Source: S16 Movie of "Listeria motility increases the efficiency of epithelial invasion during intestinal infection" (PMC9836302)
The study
The authors use two-photon imaging and computer simulation to ask how bacterial motility affects contact with gut epithelial cells and with host phagocytes.

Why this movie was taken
To look at neutrophils and bacteria in the same field. Neutrophils from LysM-GFP mice are green; Lm grown at room temperature (Lm-RT) are labelled with BacLight-Red. Two recordings are stacked, each with its own clock. Top: labelled f=25s, clock min:sec, 0:00 to 10:06. Bottom: labelled f=100ms, clock in seconds, 0.000 to 3.852. Right panels enlarge the yellow boxes on the left. Coloured lines are time-encoded cell tracks. Scale bars 50 µm. By file order and caption, the sample is mouse blood on a slide; but that caption gives 16 s for the slow recording, and the printed 25 s is closer to the 24 s of the companion movie (S17, neutrophils on the luminal surface of explanted mouse ileum rechallenged with Lm-RT), so the preparation is uncertain.

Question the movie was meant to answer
How do neutrophils and bacteria each move, and how do they interact, if at all?

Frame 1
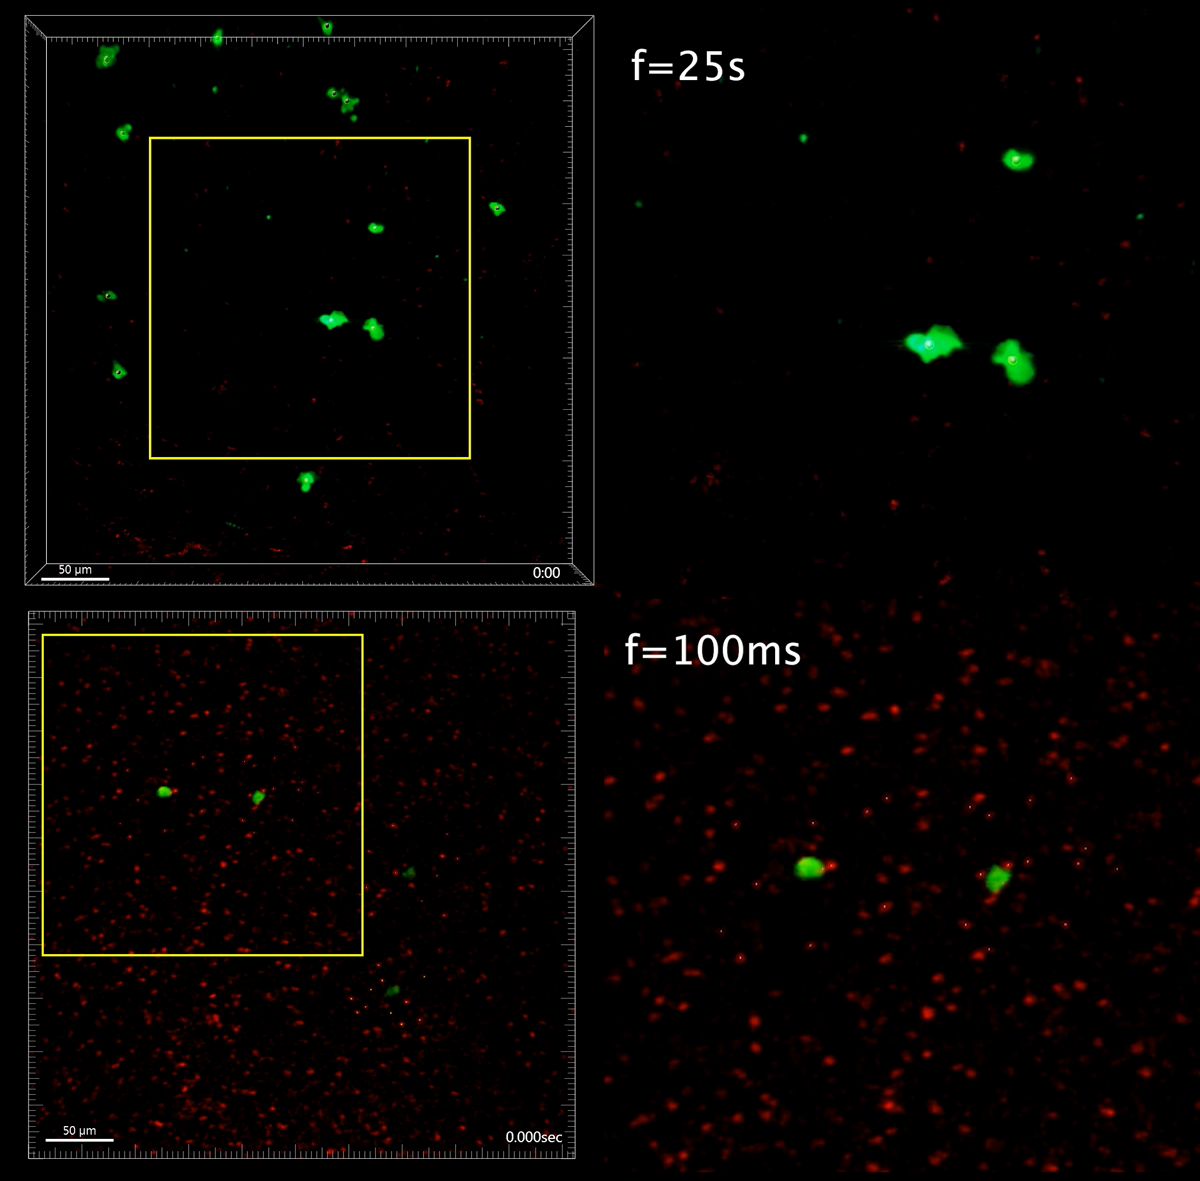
Two kinds of motile cell share this field, and they move by different machinery. Neutrophils, marked by GFP from the LysM promoter (bright in neutrophils, dimmer in monocytes and macrophages), crawl by pushing out actin-rich protrusions at the front and contracting myosin at the rear, typically at several micrometres per minute when on a surface. *Listeria* grown at room temperature make flagella, which are largely repressed at 37 °C in most strains (PMC3150276), and can swim at micrometres to tens of micrometres per second. That gap explains the two recordings: 25 s intervals can follow a crawling neutrophil, but a swimming bacterium needs about 100 ms. The experiment asks whether neutrophils pursue or capture bacteria, or whether encounters depend mainly on bacterial swimming and chance.

At the start, neutrophils are few and scattered. In the slow recording several have lobed, irregular outlines, including the two central cells, suggesting that they are adherent and already extending protrusions. The two enlarged neutrophils in the fast recording are more compact. Bacteria there greatly outnumber neutrophils and are dispersed; those in the slow field look sparser. A few bacteria lie against the two neutrophils, one beside the first and about three around the second, but a single projected view cannot establish contact, and motion is still unknown.

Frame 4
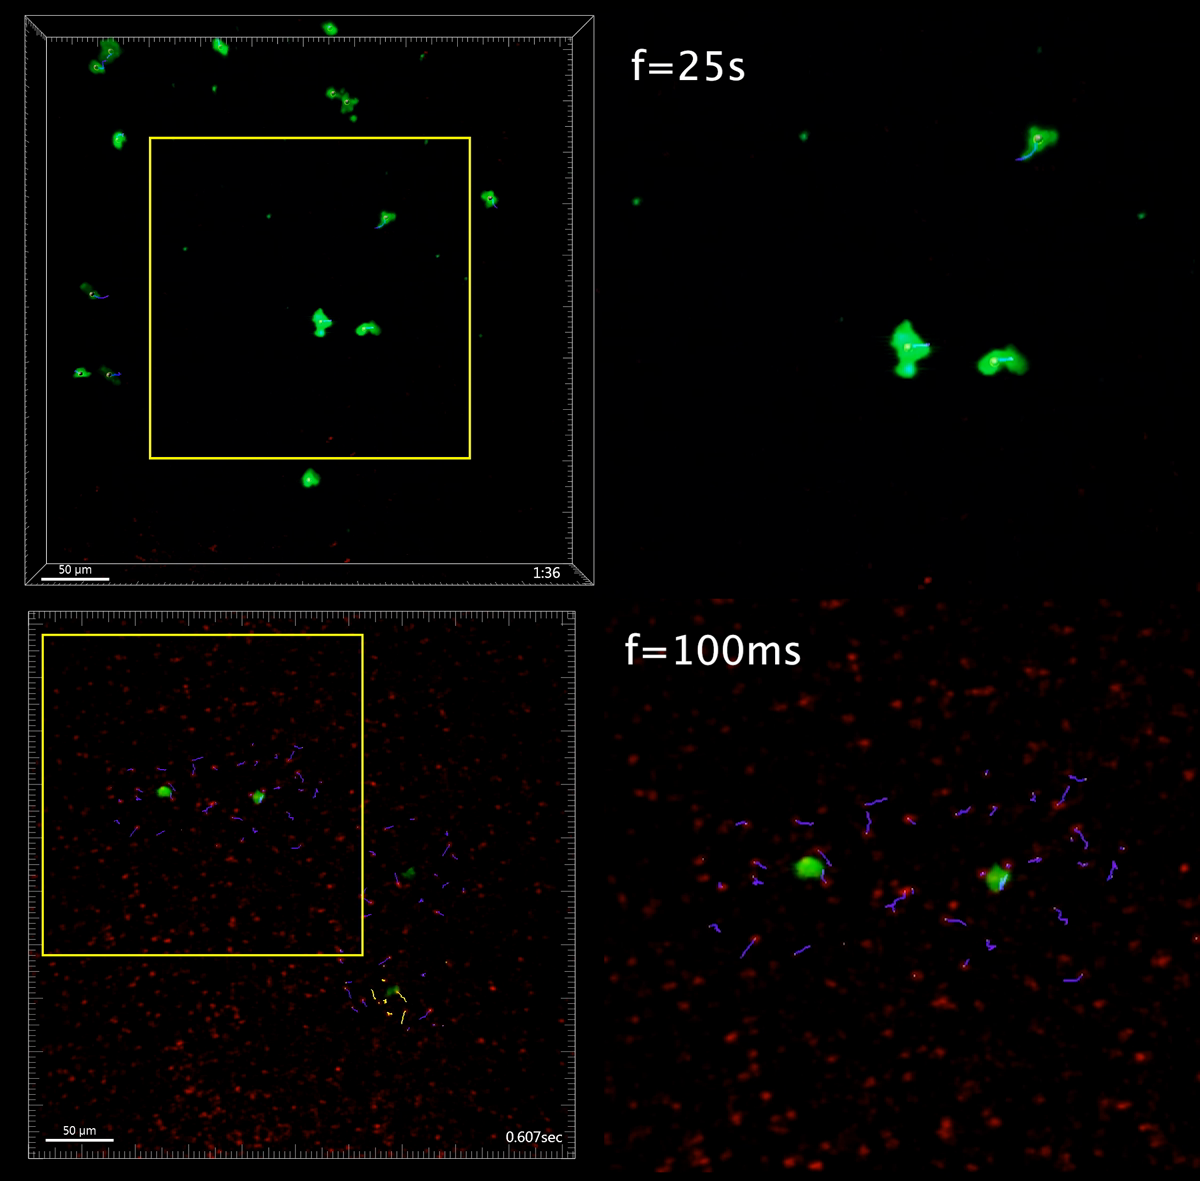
The neutrophils in the slow recording are crawling, which supports the idea that they are adherent. Over 96 s the two central cells shift roughly 5 to 9 µm in the same direction, while the neighbour above them moves about 11 µm away on a nearly opposite heading, so bulk drift alone cannot explain the movement. Each cell remodels its outline as it goes: the upper cell stretches out from a compact shape, and the central pair extend and withdraw lobes, probably through cycles of actin-driven protrusion and myosin contraction.

In the fast recording, bacteria tracked around the neutrophils typically cover about 4 µm in 0.6 s and the fastest about 10 µm, in varied directions. That is too far for diffusion and too disordered for simple flow, so they are probably swimming with flagella, roughly 50 to 150 times faster than neutrophils crawl. The tracks show no common convergence on neutrophils. However, two bacterial signals flanking one neutrophil have held their places to within about 2 µm since the start, so they could be stopped against the cell; no uptake is evident. In the slow field the visible bacteria fall to roughly a seventh of their starting number, which without visible uptake could reflect swimming away, settling or fading label.

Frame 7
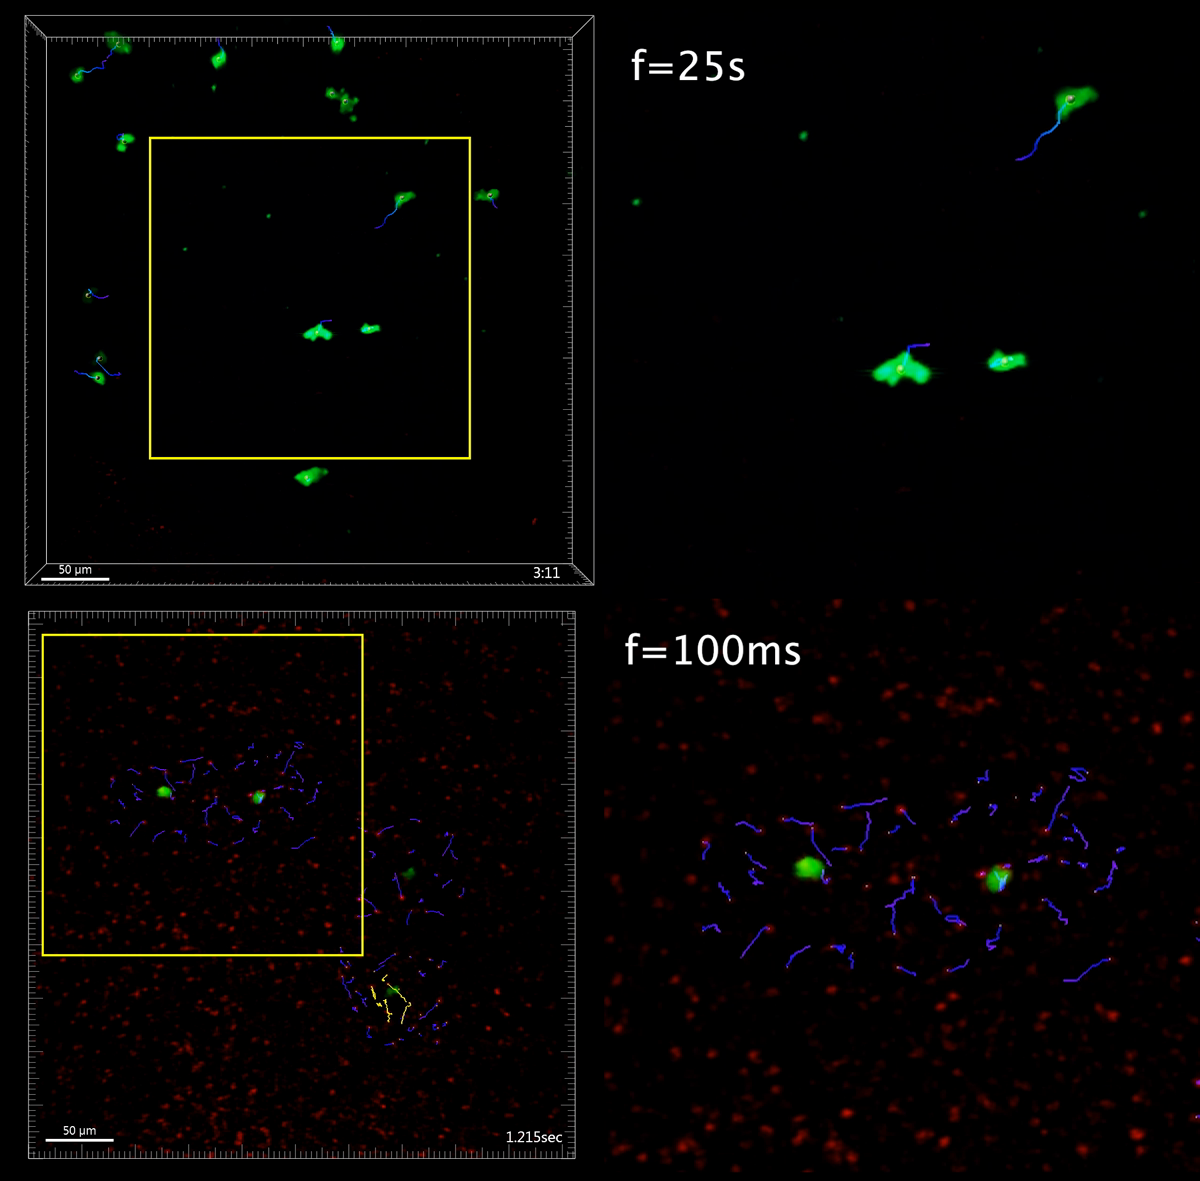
The neutrophils are migrating actively and independently: small GFP-positive specks stay put while the cells among them crawl in different directions, which rules out drift. The upper cell has polarised, with an elongated body and persistent movement away from the central pair. It covers about 20 µm in 95 s, nearly twice its earlier speed. The larger central cell withdraws one lobe, spreads others sideways and turns sharply, moving about 8 µm, so competing protrusions probably steer it. Its neighbour contracts, then reverses and heads back a few micrometres. One bacterium shows briefly about 20 µm from the pair and none stays near these cells, so pursuit need not explain their turns.

In the fast recording, a typical bacterial track now spans about 7 µm in a varied, sometimes bent direction, and the longest reach 15–24 µm. Swimming remains the best explanation, with the fastest bacteria roughly 60 to 100 times faster than the fastest neutrophil. The neutrophils barely change. The two signals flanking one of them have still not left after 1.2 s, and another has settled beside the second neutrophil since about 0.4–0.6 s, all moving no more than 2–3 µm while swimmers pass nearby. That favours brief stopping or attachment at the cell over mere passing; uptake is not shown.

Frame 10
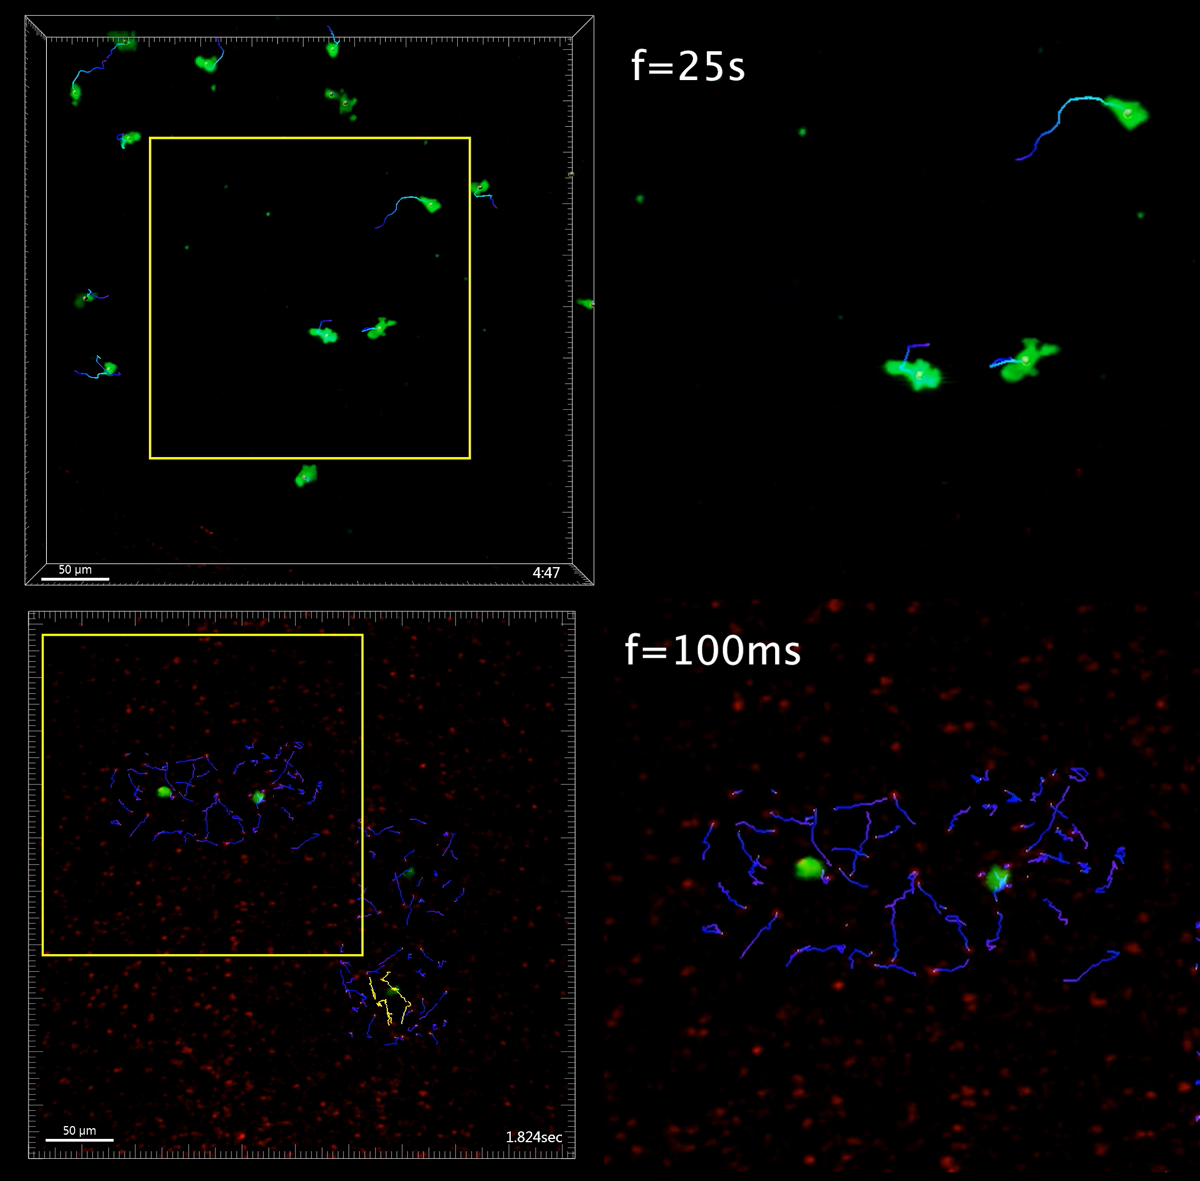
The neutrophils keep crawling by remodelling their leading edges, and the larger central cell supports the competing-protrusion idea. Its spread lobes first form an arch, then most of the cell body moves into one lobe while the opposite one thins into a trailing tail. The cell has nearly reversed its original heading, though its centre advances only about 5 µm in 96 s. Its neighbour keeps the heading it had just reversed to, spreads broadly, splits its front into two protrusions and moves about 8 µm the same way; its dimmer GFP fits a flatter cell. The pair lie about 41 µm apart, slightly more than before, so neither is closing on the other. The upper cell stays polarised, covering about 20 µm along a smooth arc: it steers one front instead of switching lobes. No bacterium persists beside these cells, so any guiding cue is unseen.

In the fast recording, many bacterial tracks lengthen in differing directions, while some stop growing, probably because those bacteria swam out of focus, were lost by the tracker or crossed the edge of the rectangular area tracked around the neutrophils. The neutrophils look unchanged over this 0.6 s and swimmers do not converge on them. The signals that had stopped beside both neutrophils are still there, about 1.8 s after the start for the flanking pair; whether they are bound is not shown.

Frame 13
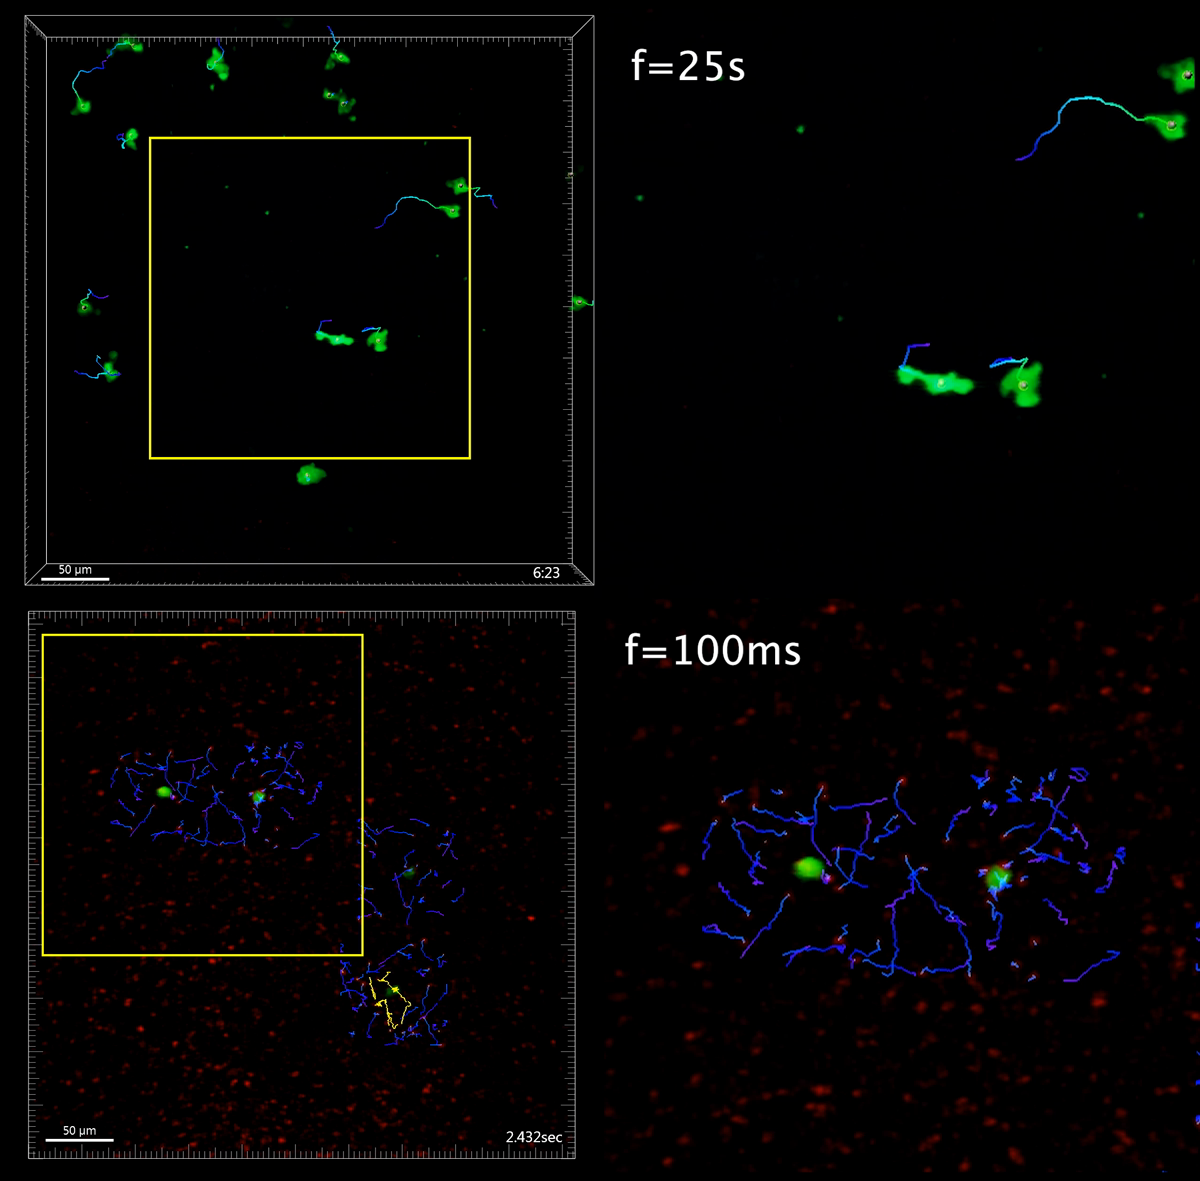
The two central neutrophils are now converging, because the larger one has kept the heading it took after its reversal. Its front pushes ahead faster than its tail retracts, stretching the cell to about 30 µm as it advances some 8 µm in 96 s, probably because actin extension outpaces myosin-driven release at the rear. Its neighbour gives up its forked front, rounds up, then spreads new lobes and turns sharply to one side, so neither of the competing protrusions won. Centre-to-centre spacing falls from about 41 to 32 µm.

The upper neutrophil stays persistent, covering about 16 µm while another neutrophil crawls toward it, and they end roughly 20 µm apart. Neutrophils can attract one another with leukotriene B4, but two approaches could equally be chance.

In the fast recording, bacteria keep swimming in unrelated directions, yet the bacterial signal beside one neutrophil has now stayed within about 3 µm for some 2 s, and the two flanking the other for about 2.4 s. Only about one bacterium in twenty away from the cells stays put that long, so the neutrophil surface probably holds or obstructs some that reach it. *Salmonella* likewise stop for seconds beside rounded cells and even beads, through physical trapping (PMC3406100). Neither neutrophil visibly responds, and no uptake is evident.

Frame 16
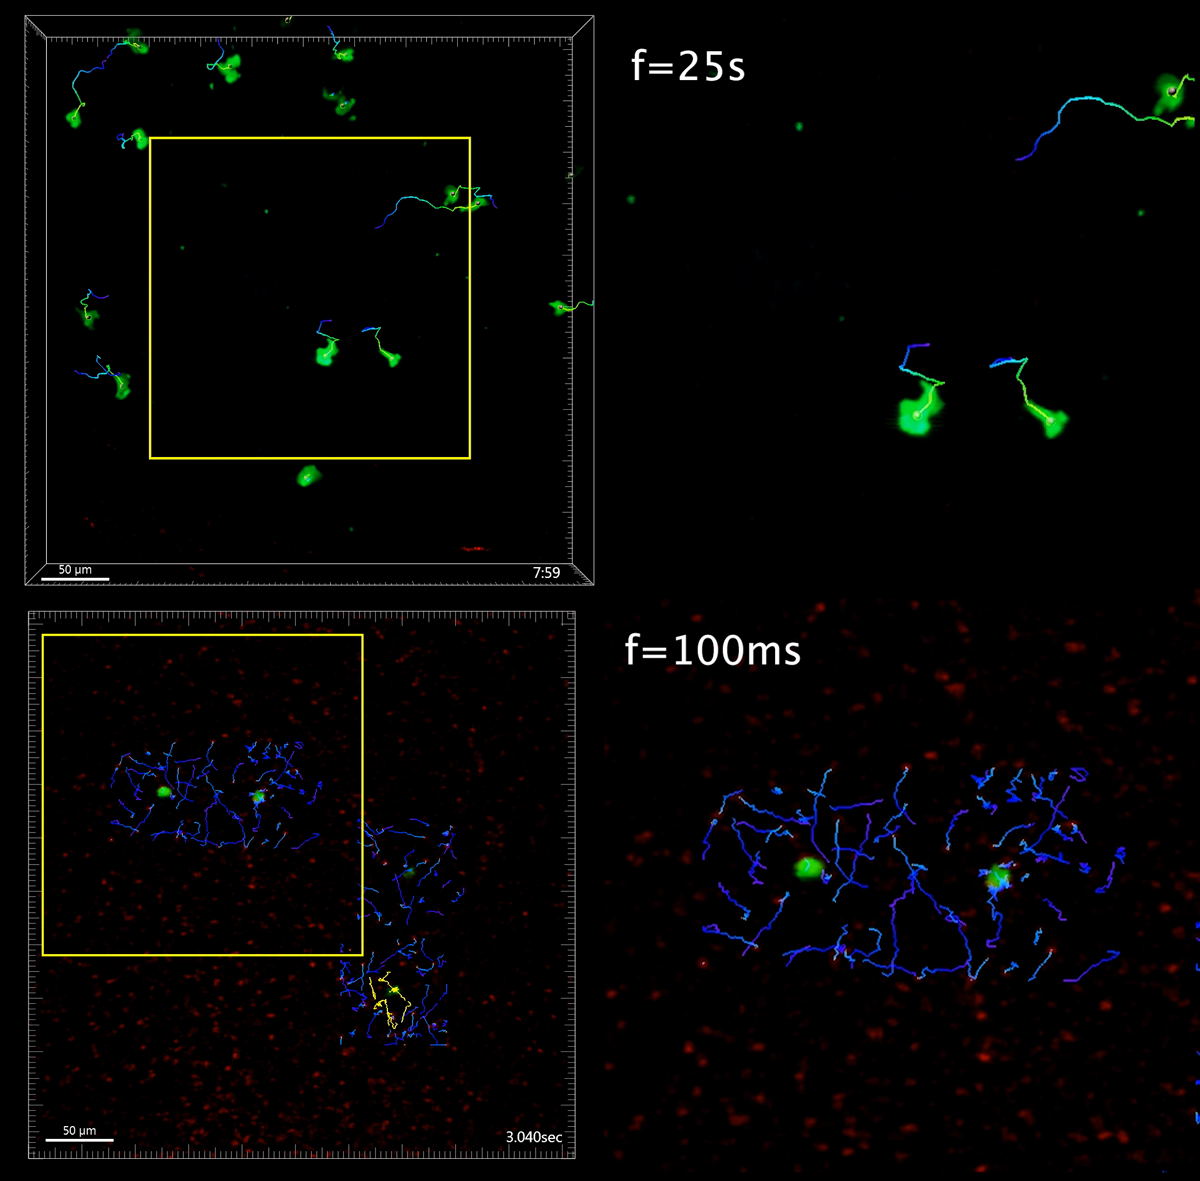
The approach of the two central neutrophils did not last: the larger turns sharply onto the heading its neighbour had already taken, both crawl the same way, then they diverge, widening their spacing from about 32 to 48 µm. That weakens attraction between them, though a shared unseen cue remains possible. The larger cell draws in its stretched front, rounds up, then spreads a broad new front to one side, moving about 12 µm and leaving a tail. Its neighbour forks again, but here one lobe wins, giving a wide front and thin tail as it covers about 15 µm, probably because the losing lobe no longer sustains actin growth. The upper pair meet in projection and seem to slide past each other.

Away from them, bright bacterial streaks roughly 20–30 µm long appear briefly in the slow field at 7:27 and 7:59, probably single bacteria swimming during image acquisition. They far outshine the remaining specks, as newcomers with unfaded label would, so fading of bacteria already in view could explain part of the loss. In the fast recording, the bacterial signal beside one neutrophil weakens after a stay of about 2 s, while one flanking the other remains within 2 µm at 3 s; departure and fading label are both possible for the first.

